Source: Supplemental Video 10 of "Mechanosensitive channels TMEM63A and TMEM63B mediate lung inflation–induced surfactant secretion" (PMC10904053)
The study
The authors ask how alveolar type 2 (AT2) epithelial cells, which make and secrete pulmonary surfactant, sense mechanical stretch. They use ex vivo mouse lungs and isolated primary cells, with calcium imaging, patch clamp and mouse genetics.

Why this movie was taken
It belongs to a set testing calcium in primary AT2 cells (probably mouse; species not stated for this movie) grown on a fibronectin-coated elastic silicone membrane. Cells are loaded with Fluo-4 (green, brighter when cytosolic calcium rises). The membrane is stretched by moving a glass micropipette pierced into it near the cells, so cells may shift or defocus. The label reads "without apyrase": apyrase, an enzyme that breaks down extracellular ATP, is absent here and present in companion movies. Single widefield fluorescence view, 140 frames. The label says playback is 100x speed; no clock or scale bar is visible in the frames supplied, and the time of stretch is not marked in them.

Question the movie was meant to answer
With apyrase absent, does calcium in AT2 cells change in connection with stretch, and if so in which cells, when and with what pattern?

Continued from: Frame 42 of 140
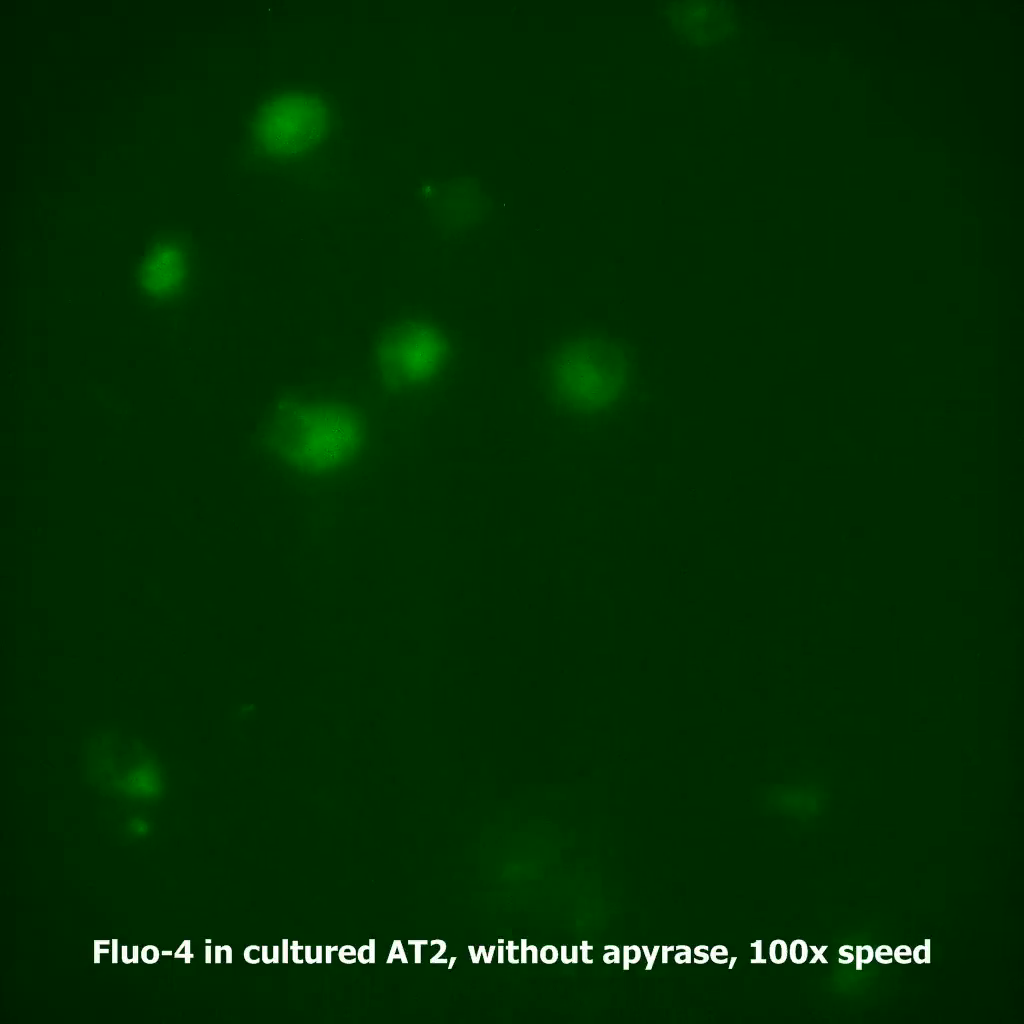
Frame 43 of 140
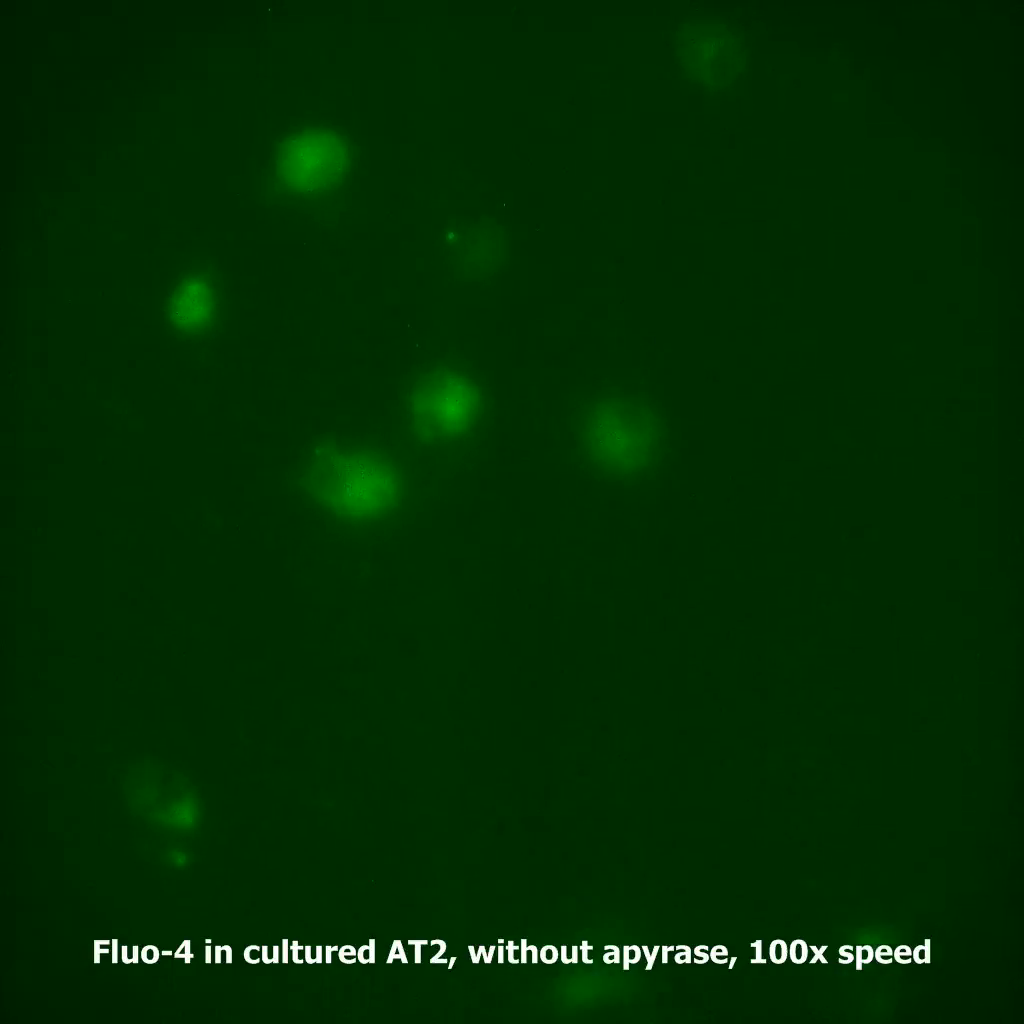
The AT2 cells are being pulled a fourth time, and this pull shows within one frame step, unlike the preceding release, which took two. If the faint blur low on the far side is the same cell as before, it moves more than twice as far as the central pair and its gap to them widens by roughly 14-16%. The top cell's gap grows by about 6%, while the pair again draws about 3-4% closer.

The lower-left cell also ends about 4% nearer the pair, so cells on one sheet receive different strains. A micropipette pulling from a single point could produce this: cells nearer its path probably lengthen most, while others are mainly carried along or compressed.

Cytosolic calcium still stays near baseline. The upper cell of the pair shows its dark notch more clearly and the isolated neighbour is slightly dimmer, as refocusing could cause. The pull therefore triggers no evident immediate, shared calcium entry, though a delayed ATP-driven rise remains possible.

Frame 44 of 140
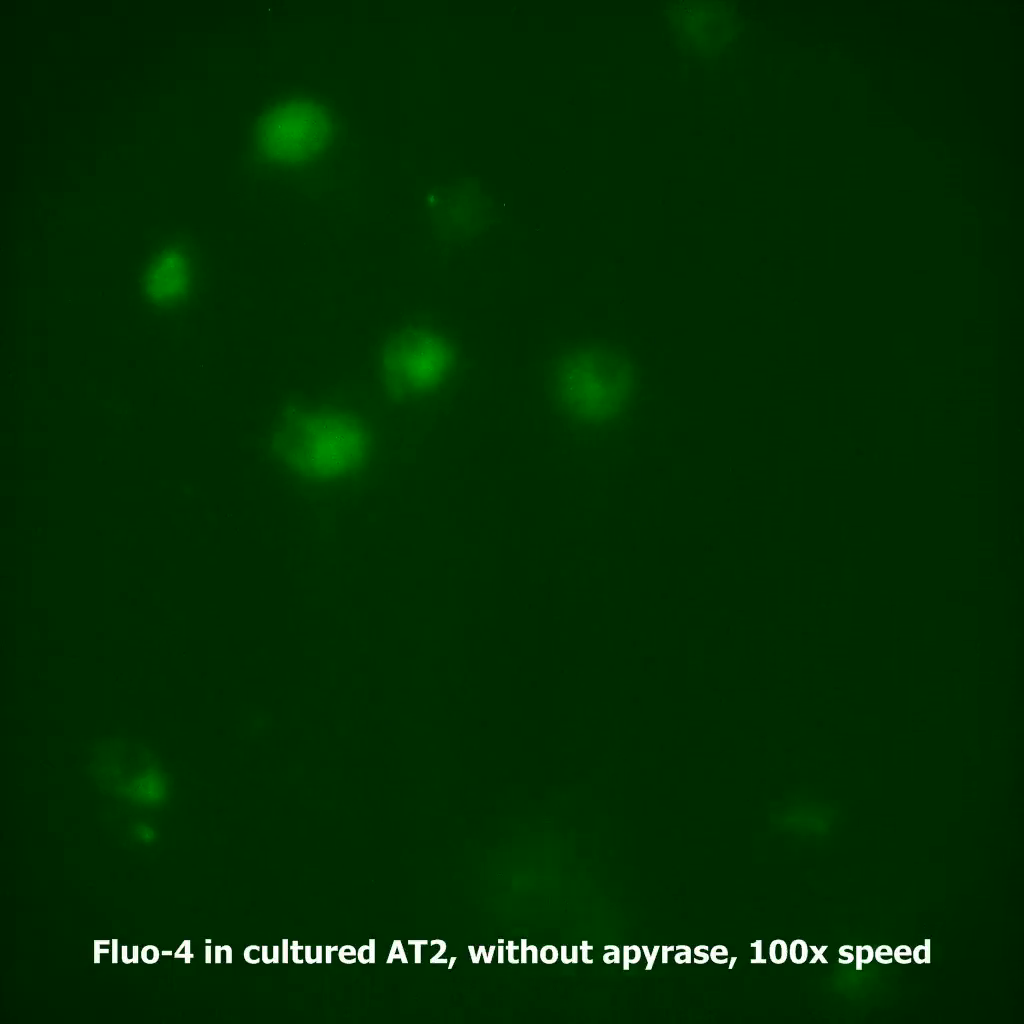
The fourth pull on the AT2 cells is released within one frame step, much faster than the third release. The low far-side cell, now very faint and blurred, moves a little over twice as far as the central pair, and its gap to them closes by roughly 12%. The top cell's gap closes by about 5%, while the pair moves about 4% apart.

The lower-left cell also moves about 4% away from the pair, repeating its behaviour in earlier cycles. Its separation shortens under tension and recovers on release, so the uneven strain is reproducible and mostly elastic. The cells followed here appear to remain attached, so detachment does not explain the quiet ones.

Cytosolic calcium shows no shared rise. The top cell's Fluo-4 is slightly brighter and more even than in earlier releases, by about 5%, which could be a small calcium rise but lies close to what focus changes produce. The isolated neighbour looks a little more compact. Since the upper cell's transient at the first pull, neither fast pulls nor fast releases have evoked a clear calcium rise; slower ATP-dependent signalling remains possible.

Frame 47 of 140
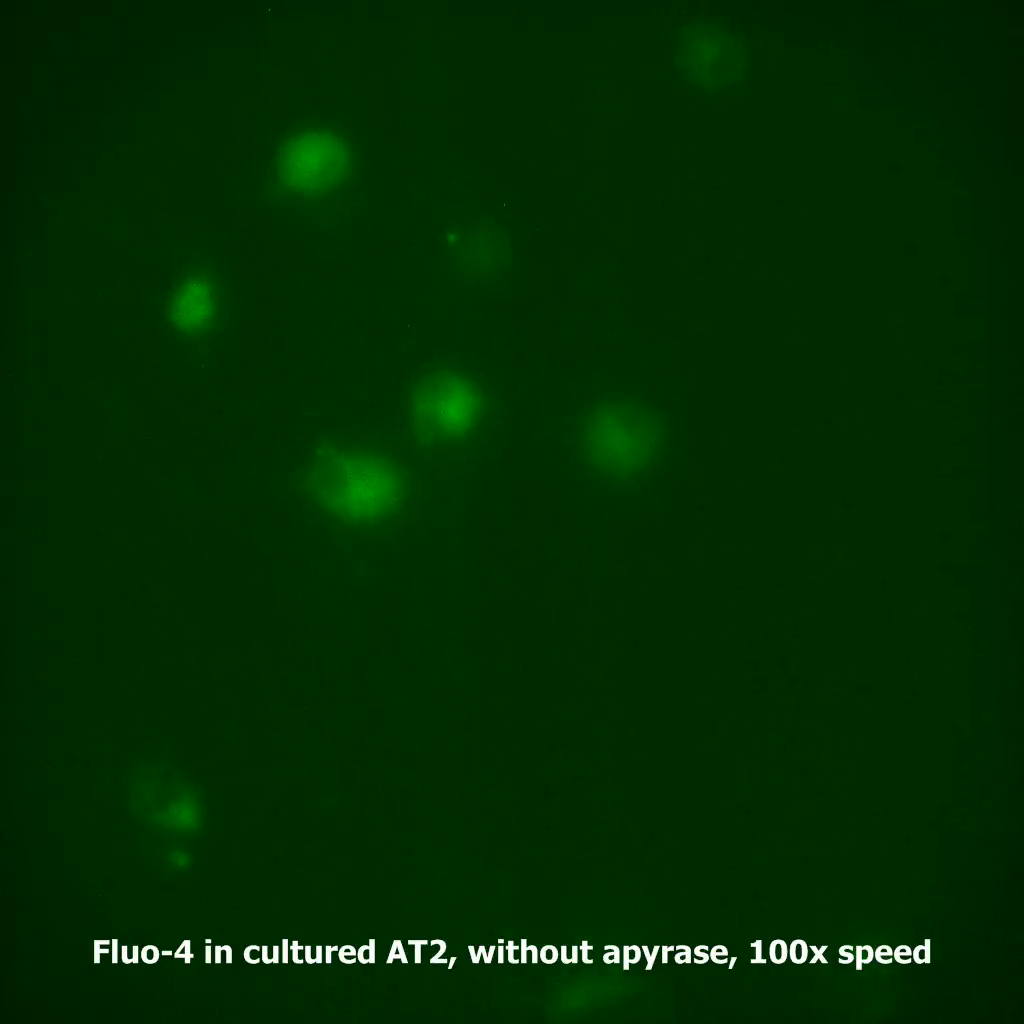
The AT2 cells are strained again without a clear new rise in cytosolic calcium. After a slight pull at frame 45, about a quarter to a third of the usual size, and a recoil at frame 46, they undergo another large pull by frame 47. The far-side cell's faint blur, if it is the same cell, moves more than twice as far as the central pair. Its gap to them widens by roughly 14% and the top cell's by about 7%, while the pair and the lower-left cell draw in by 4-5%, as in earlier pulls.

The small excursion suggests that frames catch different phases of a quicker cycle. The earlier pull counts are therefore minimum estimates, and the apparent speeds of pull and release may reflect sampling.

Fluo-4 stays near baseline in most cells. The top cell is still slightly bright at frame 45, although the pull should have dimmed it a little, and is back down by frame 47; a weak calcium rise is possible. The isolated neighbour dims, as it did in earlier pulls and then recovered, which fits tilt or defocus better than calcium loss. If stretch releases ATP here, it has not yet produced a visible sustained response.

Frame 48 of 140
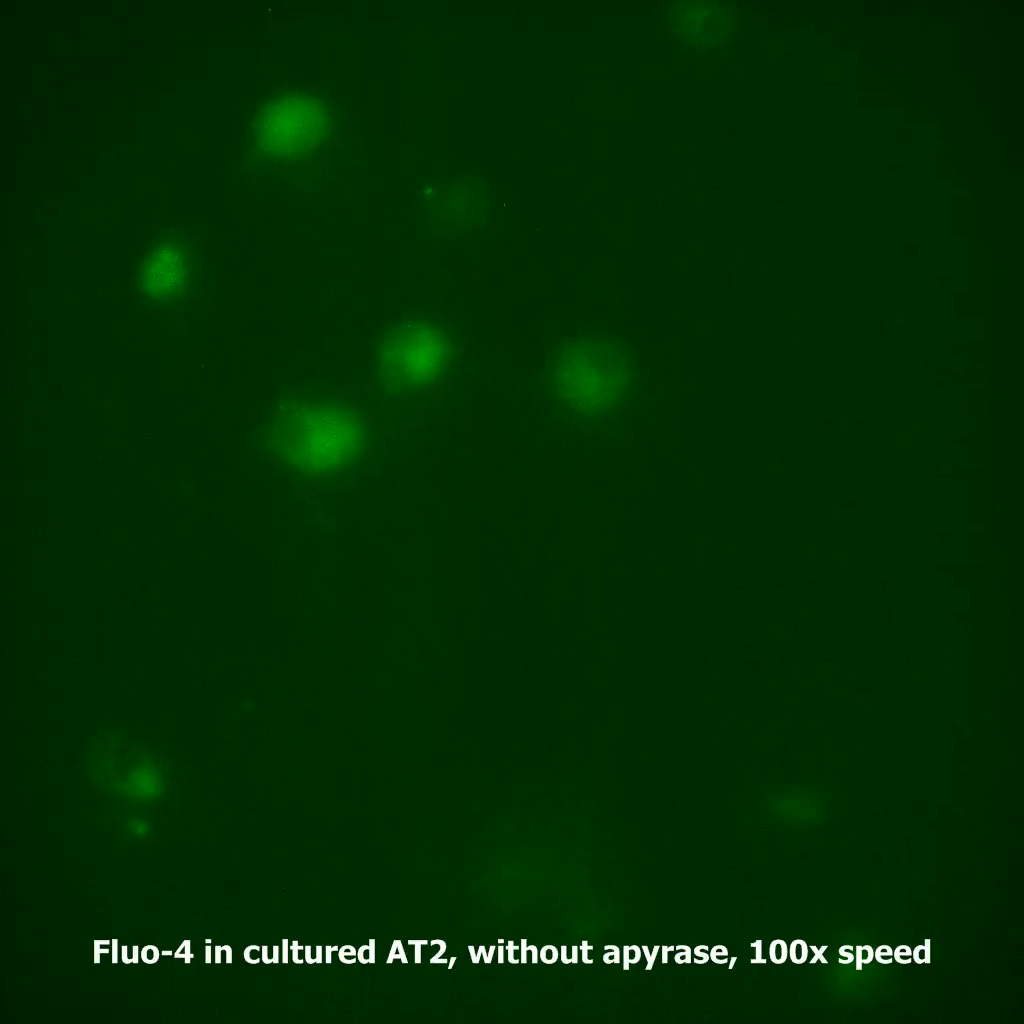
The AT2 cells are released from the last large pull, with cytosolic calcium still near baseline. The membrane recoils as before: the gap from the central pair to the faint far-side cell closes by roughly 13% and to the top cell by about 6%, while the pair and the lower-left cell move about 5% farther from each other and from the pair, respectively.

No cell brightens beyond the small changes seen with earlier movement. The lower cell's dark area softens and the isolated neighbour recovers slightly, as in earlier releases. The faint cell now visible on the far side was probably carried back into view or focus, so its appearance is not evidence of a calcium rise.

In living mouse lungs, a 15-second hyperinflation sets off transient cytosolic calcium oscillations in AT2 cells without raising their mean calcium [PMC9529882]. The single transient in the upper cell at the first pull resembles such an event, and the quiet since then shows that not every pull is answered. These rounded cells may pass little substrate strain to their membranes, or the responsive cell may need time to recover. The frames do not separate these.

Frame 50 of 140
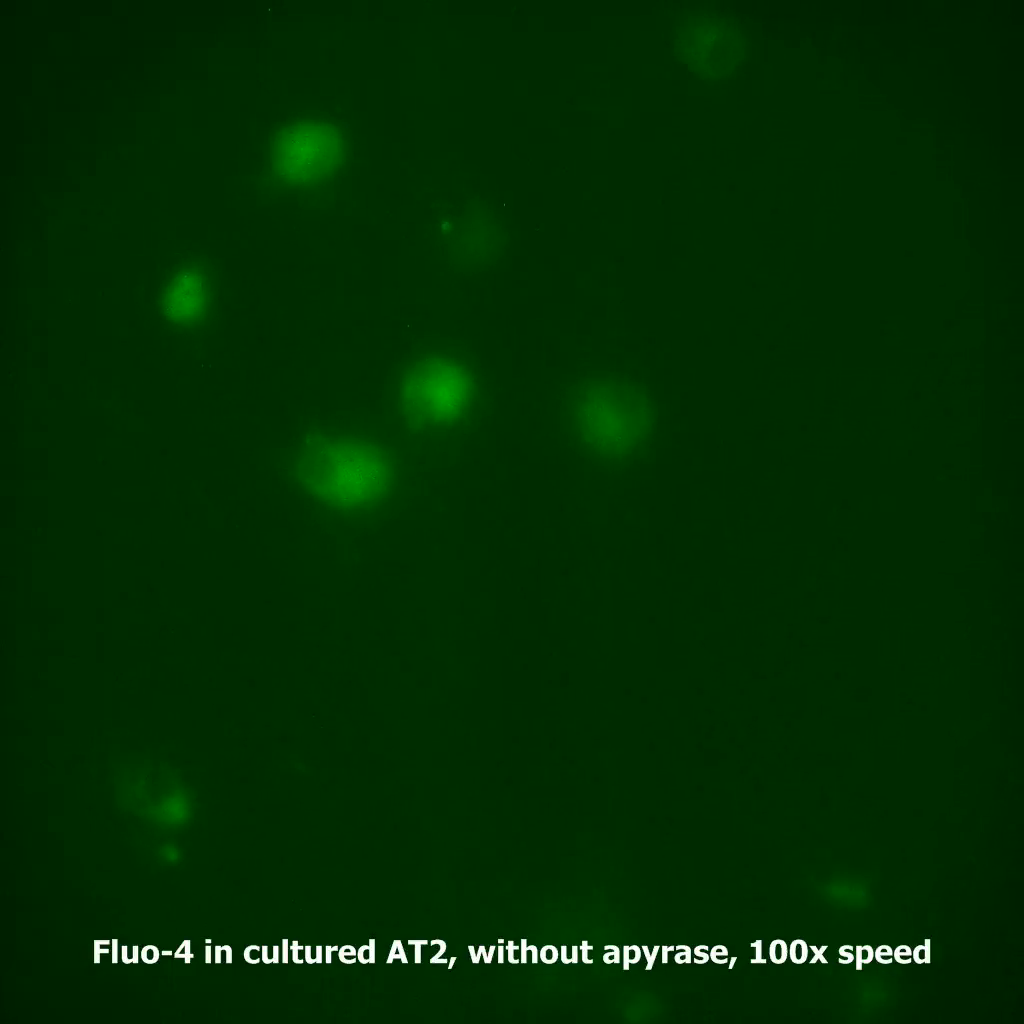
The AT2 cells are being strained again, this time in two slower steps, and calcium in the upper cell of the central pair begins to climb with them. Its Fluo-4 rises by about 9% at frame 49 and about 16% at frame 50, across the cell body, whereas the earlier fast pulls after the first left it level. No other cell rises clearly. The start of a second transient is therefore more likely than focus, though it is still small.

The low far-side cell moves a little over twice as far as the central pair. Its gap to them widens by roughly 3% by frame 49 and about 9% by frame 50, against 13-14% in earlier full pulls. The top cell's gap grows by about 4%, while the pair and the lower-left cell draw in by 2-3%, so the sheet is probably only part-way through its usual excursion.

The far-side cell becomes more compact and clearer while the isolated neighbour softens, opposite changes that fit the membrane tilting through focus. A slower ramp could drive this cell better than an abrupt tug, or the cell may simply have recovered since its first transient. There is no sign of the rise spreading to neighbours.

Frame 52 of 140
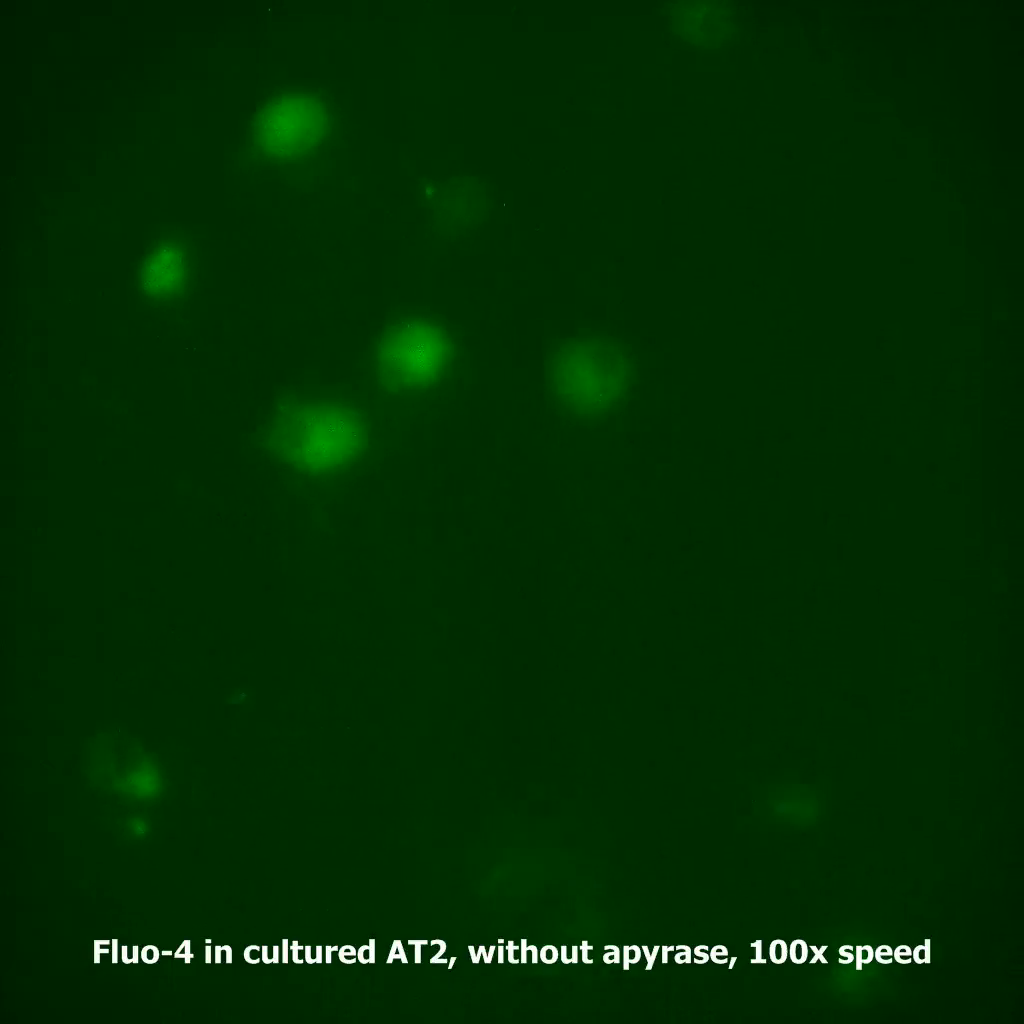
The upper cell of the central pair fires a second calcium transient while the AT2 cells are held near peak strain. Its Fluo-4 peaks at frame 51, almost half again above its level at frame 48, brightening from centre to rim, and is already falling by frame 52. The cell barely moves between frames 50 and 51, so defocus cannot explain the jump. The partner and the other cells do not follow.

This second pulse comes about 14 frames after the first and builds up during a slow pull. Maintained tension could have driven it, but a cell set oscillating by the first pull could also have reached its next cycle by chance. Store release followed by SERCA uptake would fit the quick rise and fall, though entry from outside is equally possible.

At frame 51 the low far-side cell is carried slightly farther, widening its gap to the central pair by about 2%, while the pair, top cell and lower-left cell barely move; frame 50 was therefore near the peak of this excursion for most cells. By frame 52 everything recoils: the far-side gap shrinks by roughly 10% and the top cell's by about 4%, while the pair moves about 3-4% apart.

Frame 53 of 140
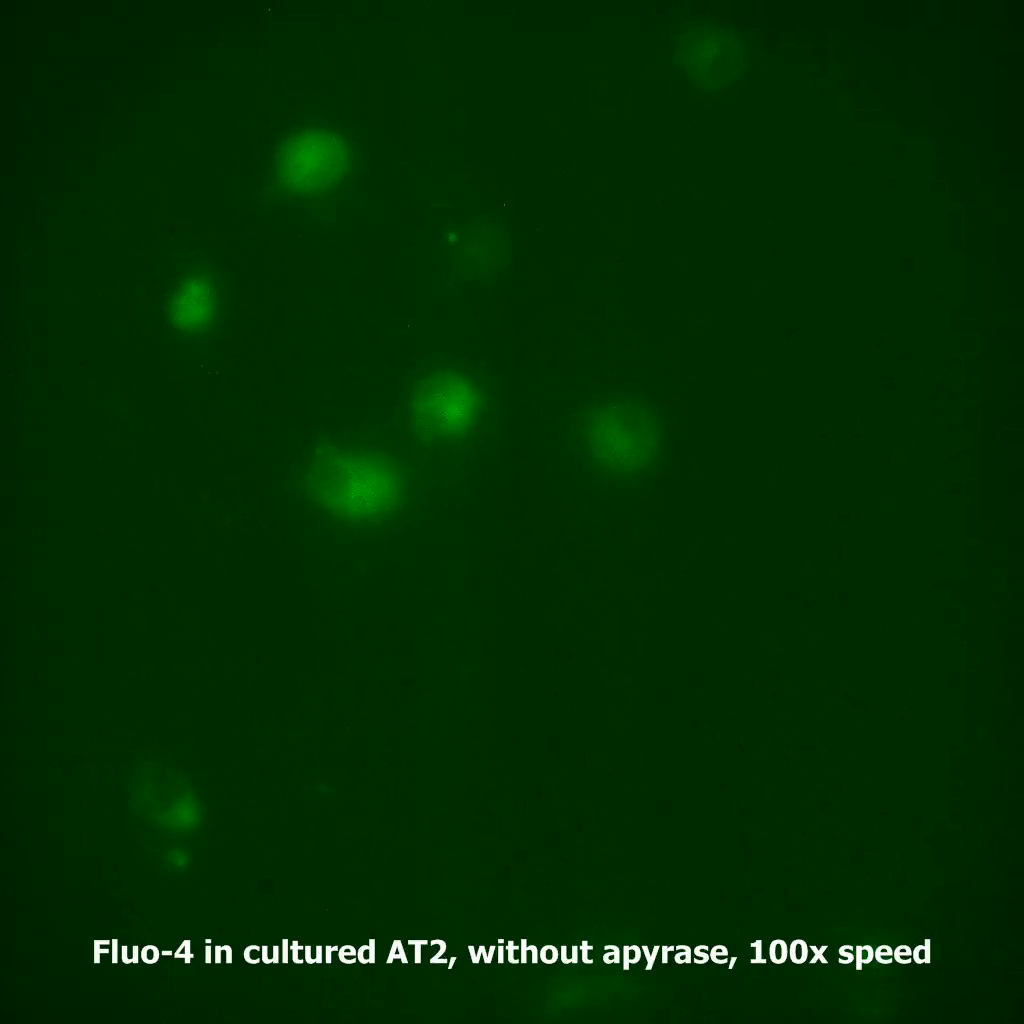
The AT2 cells are strained again within one frame step, and the second calcium transient in the upper cell of the central pair ends. Its Fluo-4 is back near its resting level, its dimmer region clear again, so calcium has been cleared within about two frames of the peak. This fast pull does not restart it, and no other cell shows a clear rise; the top cell and isolated neighbour dim slightly, as tilt or defocus did in earlier pulls.

The top cell's gap to the central pair widens by about 7%, while the pair and the lower-left cell draw in by 4-5%, as in earlier fast pulls. A faint low blur, if it is the same cell as before, moves about twice as far as the pair.

If repeated stretch were building up enough ATP to act on P2Y2 receptors throughout the dish, resting calcium might be expected to creep upward between cycles, but none does so. Any released ATP may be too little, diluted in the bath or degraded by the cells' own ectonucleotidases. Two transients now show that one cell can respond; whether its quiet neighbours can is unproven.

